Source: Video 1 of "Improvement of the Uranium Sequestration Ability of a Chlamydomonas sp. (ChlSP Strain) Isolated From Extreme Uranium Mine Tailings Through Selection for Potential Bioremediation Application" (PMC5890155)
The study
The authors isolate a unicellular green alga from acidic, metal-rich mine water at Saelices, Spain, select cells that sink fastest over repeated cycles, and measure how much uranium the original (ChlSP) and selected (ChlSG) strains take up.

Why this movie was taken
It is the control for a live-imaging test of uranium uptake. Living cells sit in U-free BG-11 medium in wells coated with poly-L-lysine to limit movement; the partner movie shows cells with uranium. The text says ChlSP, the supplement says ChlSG. Red is chlorophyll autofluorescence; blue is the display colour given for the roughly 510 nm signal, where uranium emits under 365 nm excitation. No uranium is added here, and the paper does not say what other blue signal would be. Single panel. Methods: three images 5 µm apart in depth every 10 min for 22 h at about 20 °C; the videos are described as about 20 h. No printed clock or scale bar; cells are 8-12 µm across.

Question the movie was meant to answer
Without uranium, does the cells' fluorescence colour or brightness change during long recording, and if so how?

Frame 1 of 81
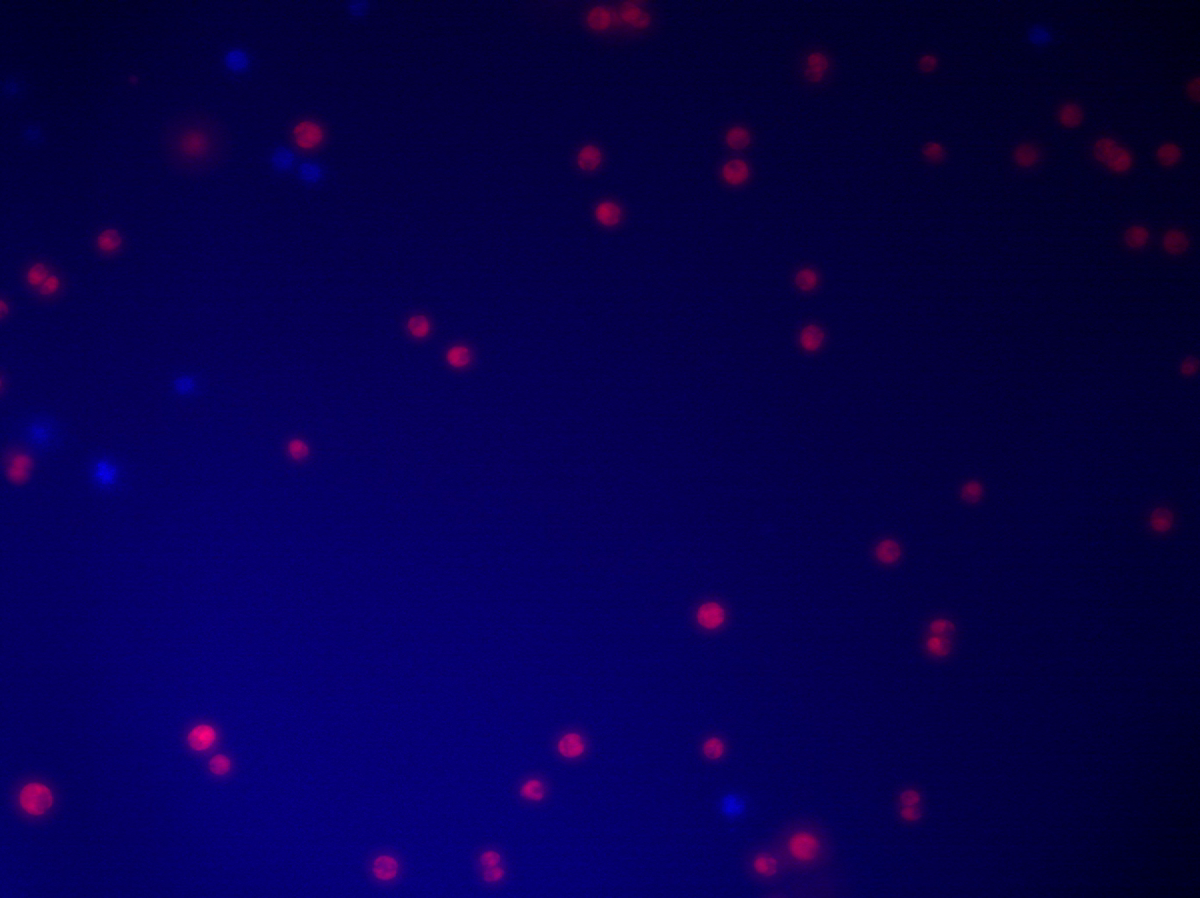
These are single-celled green algae (*Chlamydomonas*), each largely filled by one chloroplast, which in this genus is typically cup-shaped, wrapping around the nucleus and cytoplasm. Chlorophyll in its thylakoids absorbs light for photosynthesis and re-emits a small part as fluorescence, so this signal reports that the pigment is present, though not that the cell is healthy. Poly-L-lysine, being positively charged, should hold the negatively charged cell surfaces to the well. With no uranium added, the recording asks whether hours of confinement and repeated excitation alone make cells lose chlorophyll signal or gain emission near 510 nm.

At the start most cells keep their chlorophyll: roughly fifty bodies fluoresce, several with a dark notch or uneven interior that fits a cup-shaped plastid around non-pigmented cytoplasm. Some sit as tight pairs, perhaps daughters of a recent division or simply neighbours that settled together.

About ten cell-sized bodies already emit near 510 nm with no evident chlorophyll. They are probably dead or bleached cells whose flavins, walls or oxidised breakdown products autofluoresce; added uranium cannot explain them. The 510 nm haze between cells is uneven, so it probably reflects medium and illumination, and brightness is best compared within the same cell over time.

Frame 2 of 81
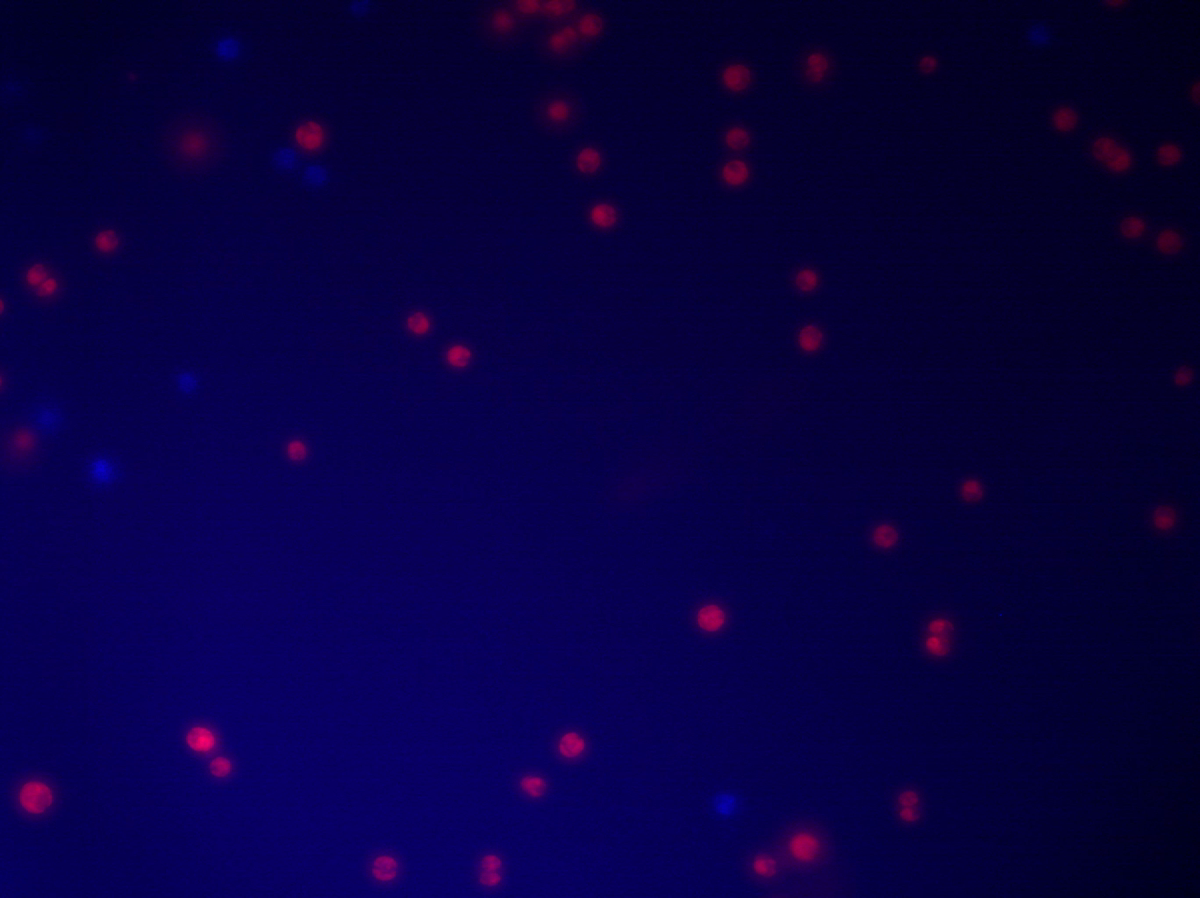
The cells keep their chlorophyll, but some are not firmly held by the poly-L-lysine, and at least one is probably swimming. A faint chlorophyll smear several cell lengths long crosses the otherwise empty centre, as a cell moving during the exposure would draw. Several pigmented cells have arrived near the top of the field, where a small loose group has formed, while a few single cells elsewhere have left their places. No 510 nm body replaces them, so they probably moved away or out of focus rather than bleached. About four in five cells stay put, and some chlorophyll-free bodies shift slightly, so passive movement probably adds to the flagellar kind. A few chloroplasts look differently oriented, perhaps because those cells turned.

The 510 nm haze falls across the medium, while chlorophyll in the settled cells changes little. Photobleaching of medium fluorescence or a change in illumination could explain this. No settled pigmented cell visibly gains a 510 nm signal, and the close pairs have not visibly divided further.

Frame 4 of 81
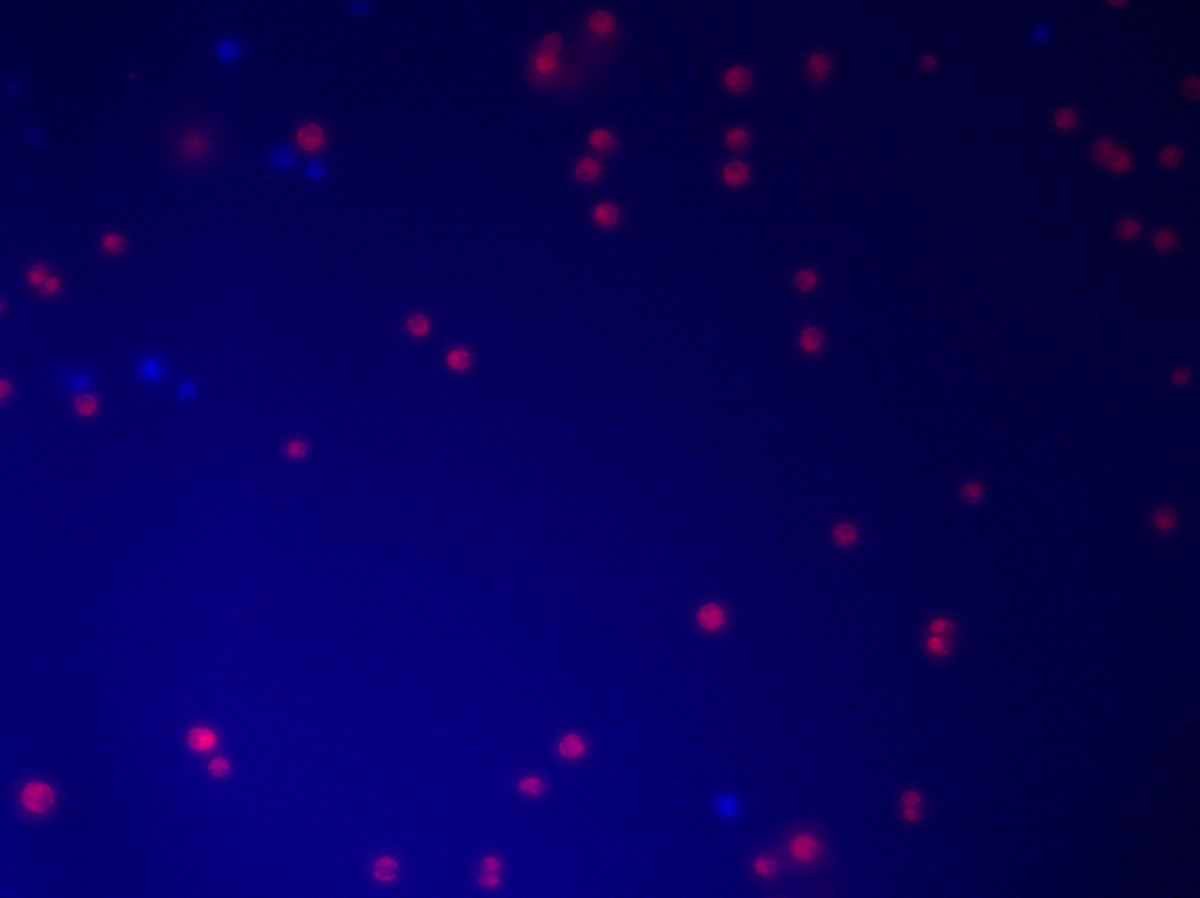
The algae keep their chlorophyll while weakly attached ones go on moving; frame 3 repeats frame 2, so all the change here belongs to one step between time points and says nothing about a pause. One pigmented cell shifts about a cell diameter or more while its neighbours stay put, so bulk flow is unlikely; flagellar gliding or local detachment could explain it. Near the left edge, two chlorophyll-free bodies move the same general way, by about two and four to five diameters, along with what is probably the same pigmented cell, now in sharper focus, while a third nearby body hardly moves. Bodies that are probably dead should not propel themselves, so local fluid movement or a push from a motile cell is likely. The loose group at the top also rearranges, and some of its cells blur, probably through movement in depth.

The 510 nm haze rises again, which weakens photobleaching as the cause of its earlier fall and favours changing illumination or exposure. Settled cells gain no distinct 510 nm emission of their own, and no new division is evident.

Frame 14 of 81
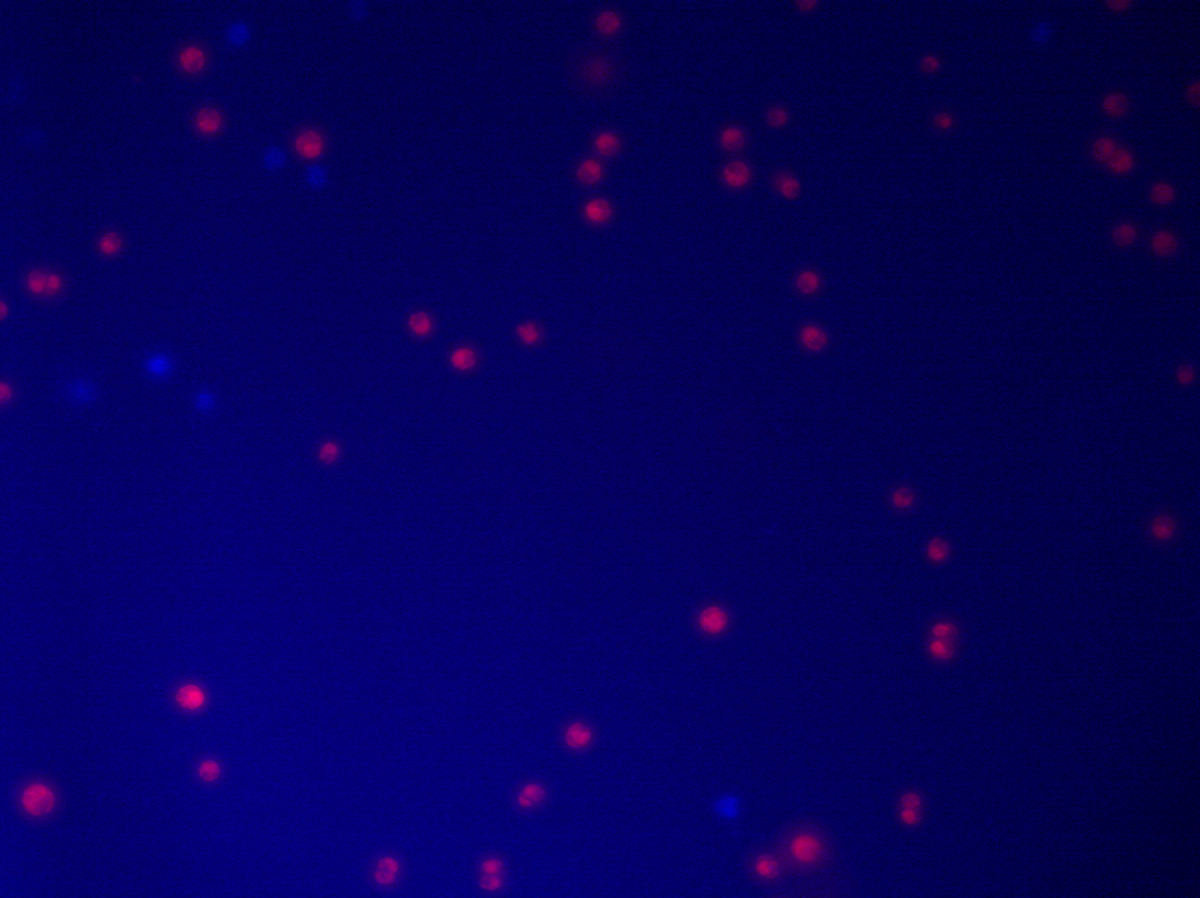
Part of the population is still motile, and the reversals now favour self-propulsion over drift. What appears to be one large pigmented cell leaves its smaller neighbour, is about six cell diameters away by frame 8, returns to within about three, goes out again and comes partly back, while that neighbour barely moves. *Chlamydomonas* is known to glide on surface-attached flagella, pulled toward the leading flagellum by dynein-1b on intraflagellar transport trains [PMC3679542]; gliding or brief swims are likely here, though no flagella are visible and sparse sampling leaves identities uncertain.

The loose group at the top spreads out and largely disperses. Chlorophyll-free bodies mostly shift only slightly.

One anchored cell may be dividing. Near the bottom edge, a round cell with a dark band across its chloroplast gradually becomes longer, narrower and two-lobed without leaving its place, as early cleavage into two daughters would look; two cells already inside one wall turning into view would look similar. The close pairs stay paired.

Settled cells keep their chlorophyll without a distinct gain at 510 nm, while the haze fluctuates.

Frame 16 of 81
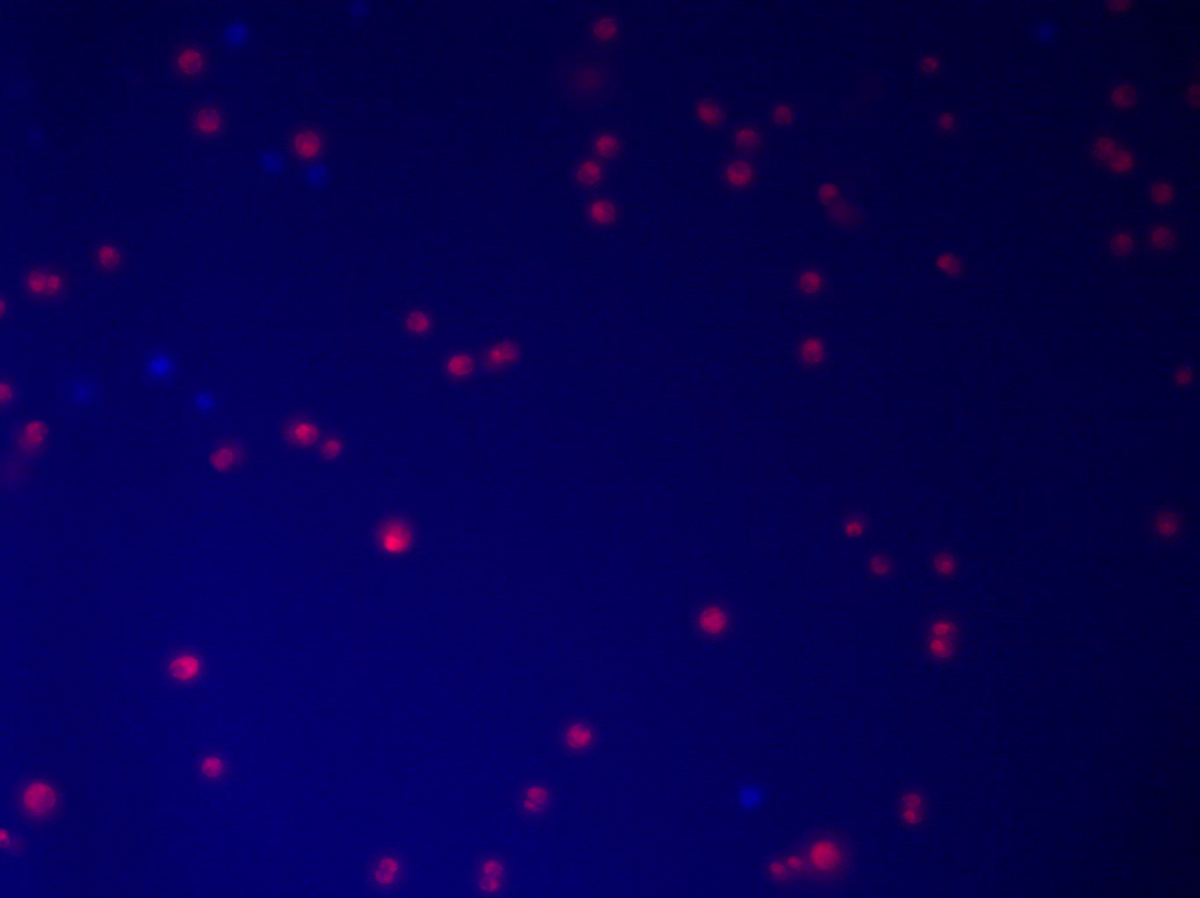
The algae are recruiting more pigmented cells into the imaged layer. Several full-sized cells now occupy clear space in the lower-left half, with others on the left edge and upper right. They appear within two frames, singly and far from any likely parent, so they probably swam in or sank from above; division would not place them there. Some carry an offset blurred halo, which fits movement between focal planes, and one resident cell shifts about a diameter and shows a different chloroplast notch, so it probably turned.

Near the bottom, the large cell's small neighbour now looks like two smaller bodies. They could be separating daughters, but a turned pair or a newcomer would look similar. The nearby chlorophyll-free body shifts the same way as the large cell, suggesting local pushing or flow.

Arrivals and residents keep strong chlorophyll, no new 510 nm bodies appear, and the haze is only slightly dimmer. Gains in total chlorophyll signal here reflect cell traffic, not brighter cells.

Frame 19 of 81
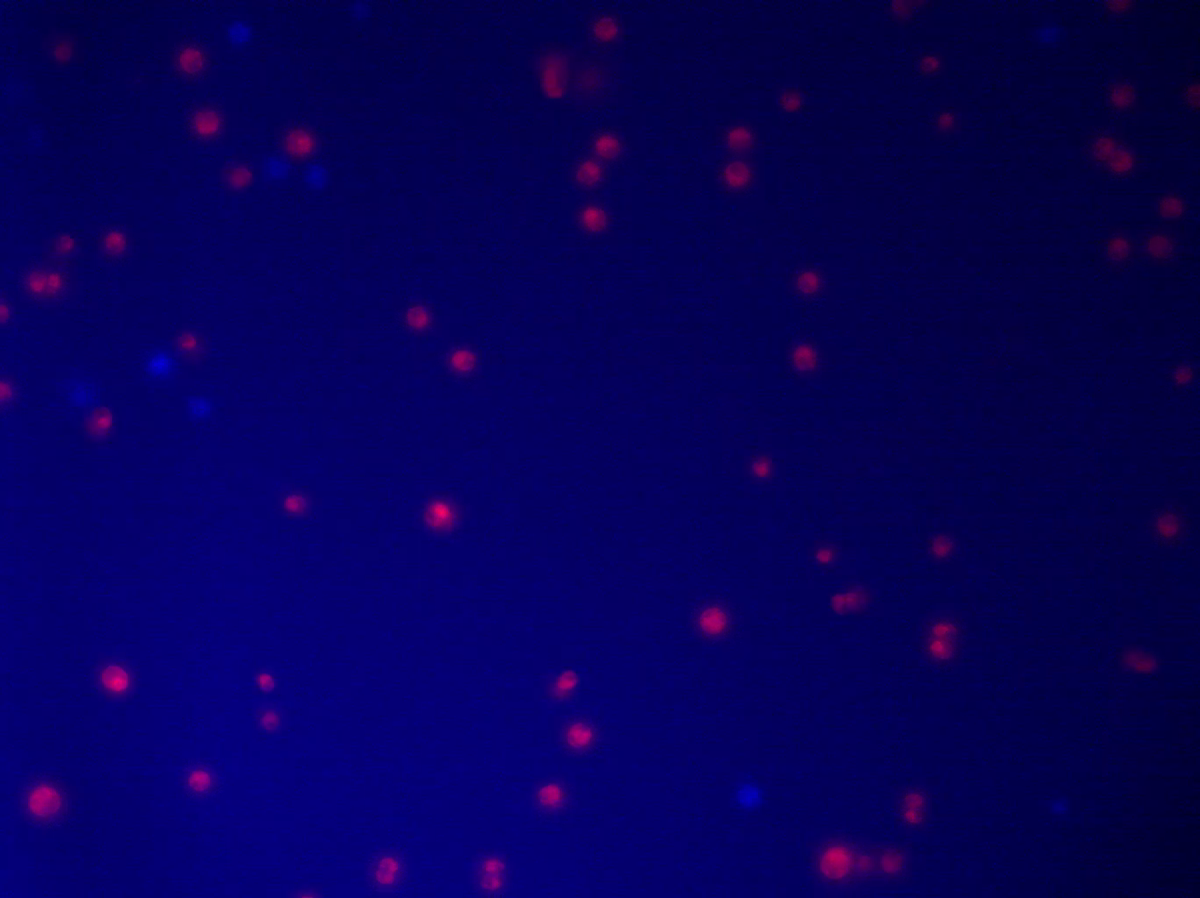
Motile algae are turning over faster in the imaged layer: only about three in five pigmented cells now keep their place from one time point to the next, against about four in five earlier. The last two frames show the same image, so the apparent stillness at the end is not a pause by the cells. Some recent arrivals leave the lower-left area, while other cells appear singly there, along the left side and near the right edge. Swimming, gliding or movement in depth could exchange them. Two small cells appear close together in clear space; they may be young daughters, but no parent is seen there.

The large cell near the bottom shifts only slightly, yet two small bodies now lie on its opposite side and farther apart. If they are the same pair, they are mobile or were pushed around it, but their identity is uncertain. The long-standing close pairs remain paired.

One small chlorophyll-free body newly emits near 510 nm toward the lower right. No pigmented cell occupied that spot in the previous time point, so it probably drifted or sank into focus rather than bleached in place. Settled cells keep their chlorophyll without a distinct 510 nm gain.

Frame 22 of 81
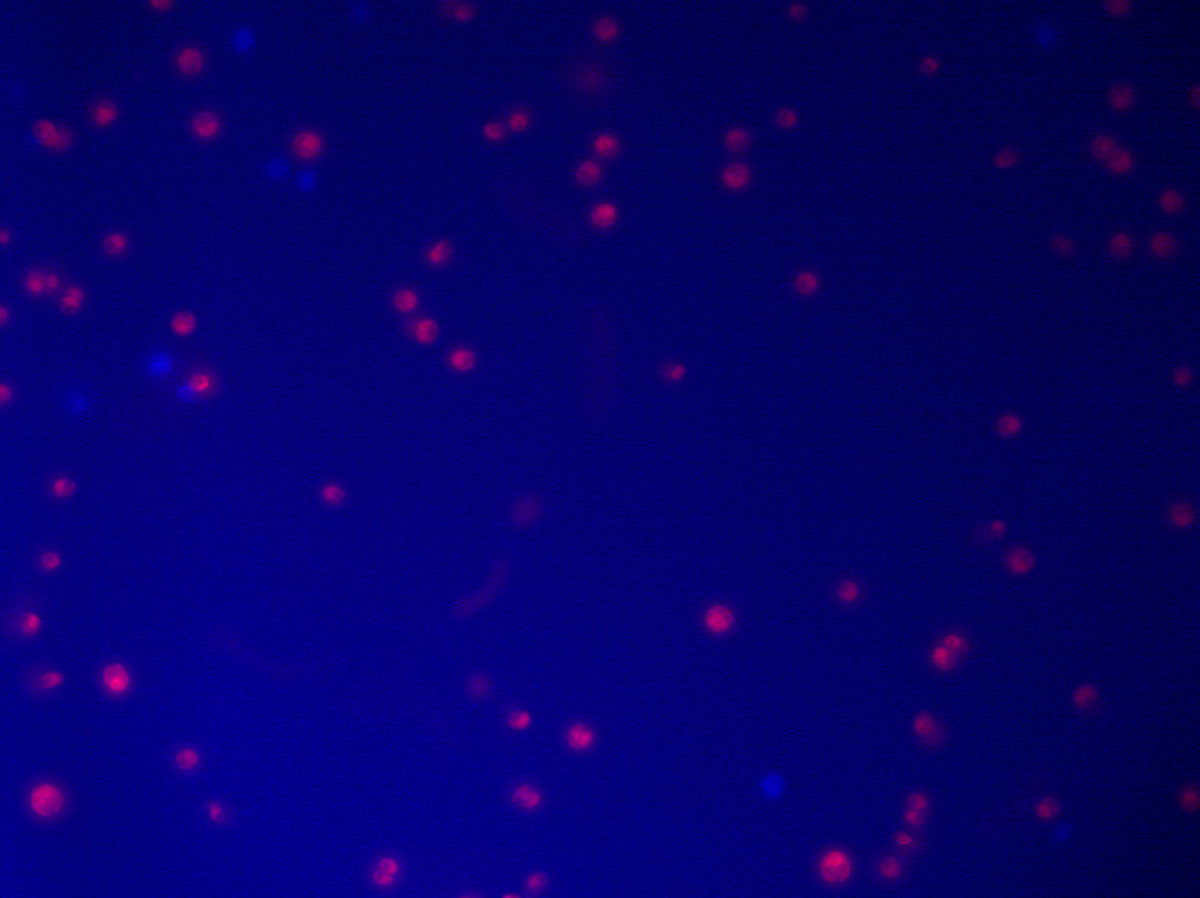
Swimming has become common among these algae: from frame 20 chlorophyll is smeared into faint tracks, and in the current frame curved ones lie in the centre and lower left, one two to three cell lengths long and others longer and dimmer. A cell crossing the field during a single exposure would draw such a path. The length fits flagellar swimming better than slow gliding, though exposure time is unknown, and it strengthens the earlier case for self-propulsion.

Traffic is heavy throughout, with little more than half of the cells keeping their place between time points. The large bright cell near the centre is gone by frame 20 and no 510 nm body replaces it, so it probably left. A close pair near the bottom is gone by the current frame, but whether it separated or departed together is unclear.

The 510 nm body at lower right shifts about a diameter, probably stirred or pushed by swimmers. Two pigmented cells at left now lie against 510 nm bodies already nearby, so this is contact or overlap, not gained emission. Settled cells keep their chlorophyll while the haze brightens again.

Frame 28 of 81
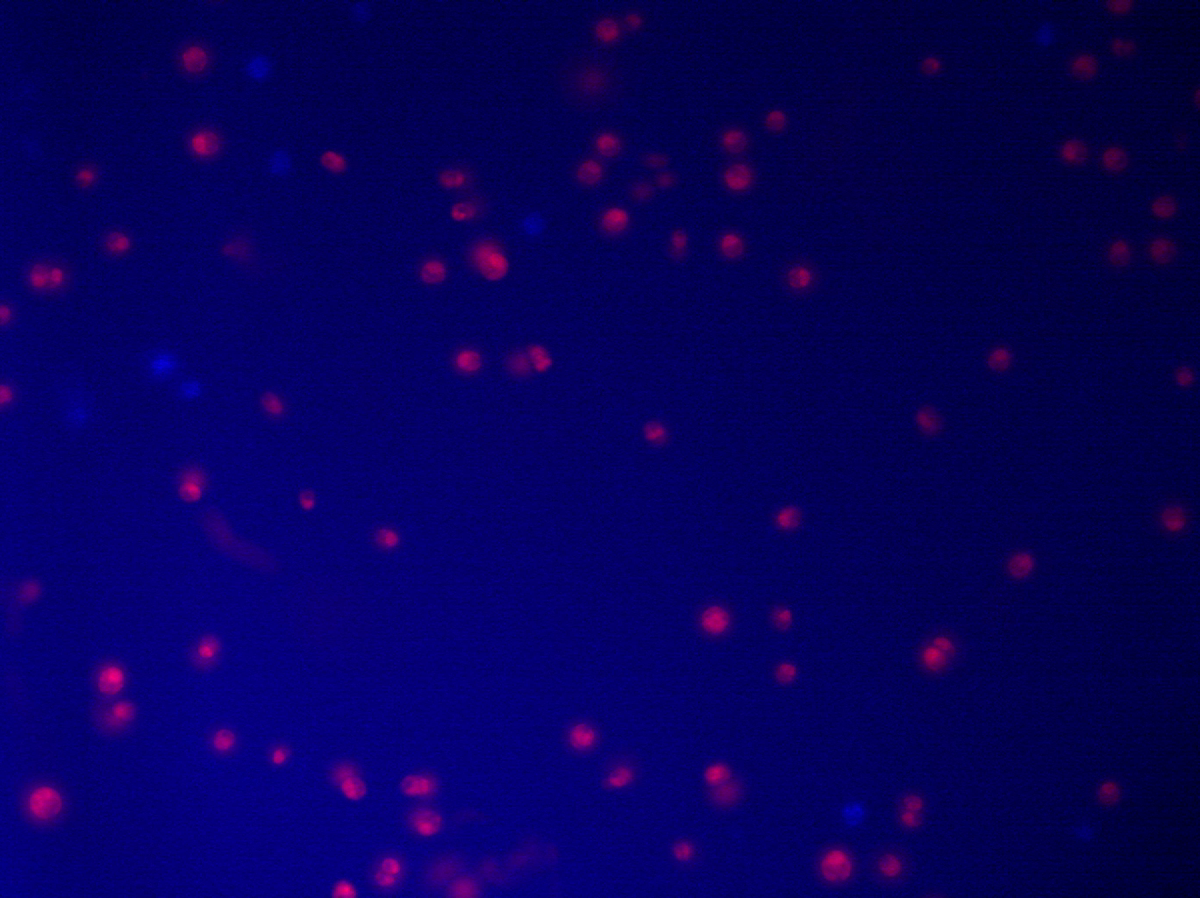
The algae now fall into two groups: anchored cells that hold their places for the whole interval, and a motile pool that reshuffles almost completely from one sampled frame to the next. Fresh chlorophyll streaks at left-centre and along the bottom fit swimming again. Toward the upper right, one close pair draws apart by about a cell width, more like neighbours separating than a new division. Loose doublets in the centre come and go; if the three depth images are merged, one moving cell could appear more than once, which weakens my earlier suggestion of young daughters.

Motile cells probably also transport debris. A large pigmented cell at upper left and the 510 nm body beside it disappear late, and a similar duo appears several diameters away, perhaps pushed or stuck together. The lower-right 510 nm body also migrates stepwise.

A pigmented cell overlapping a 510 nm body at left leaves it unchanged, supporting contact, not gained emission. Anchored cells keep their chlorophyll; the haze dims.

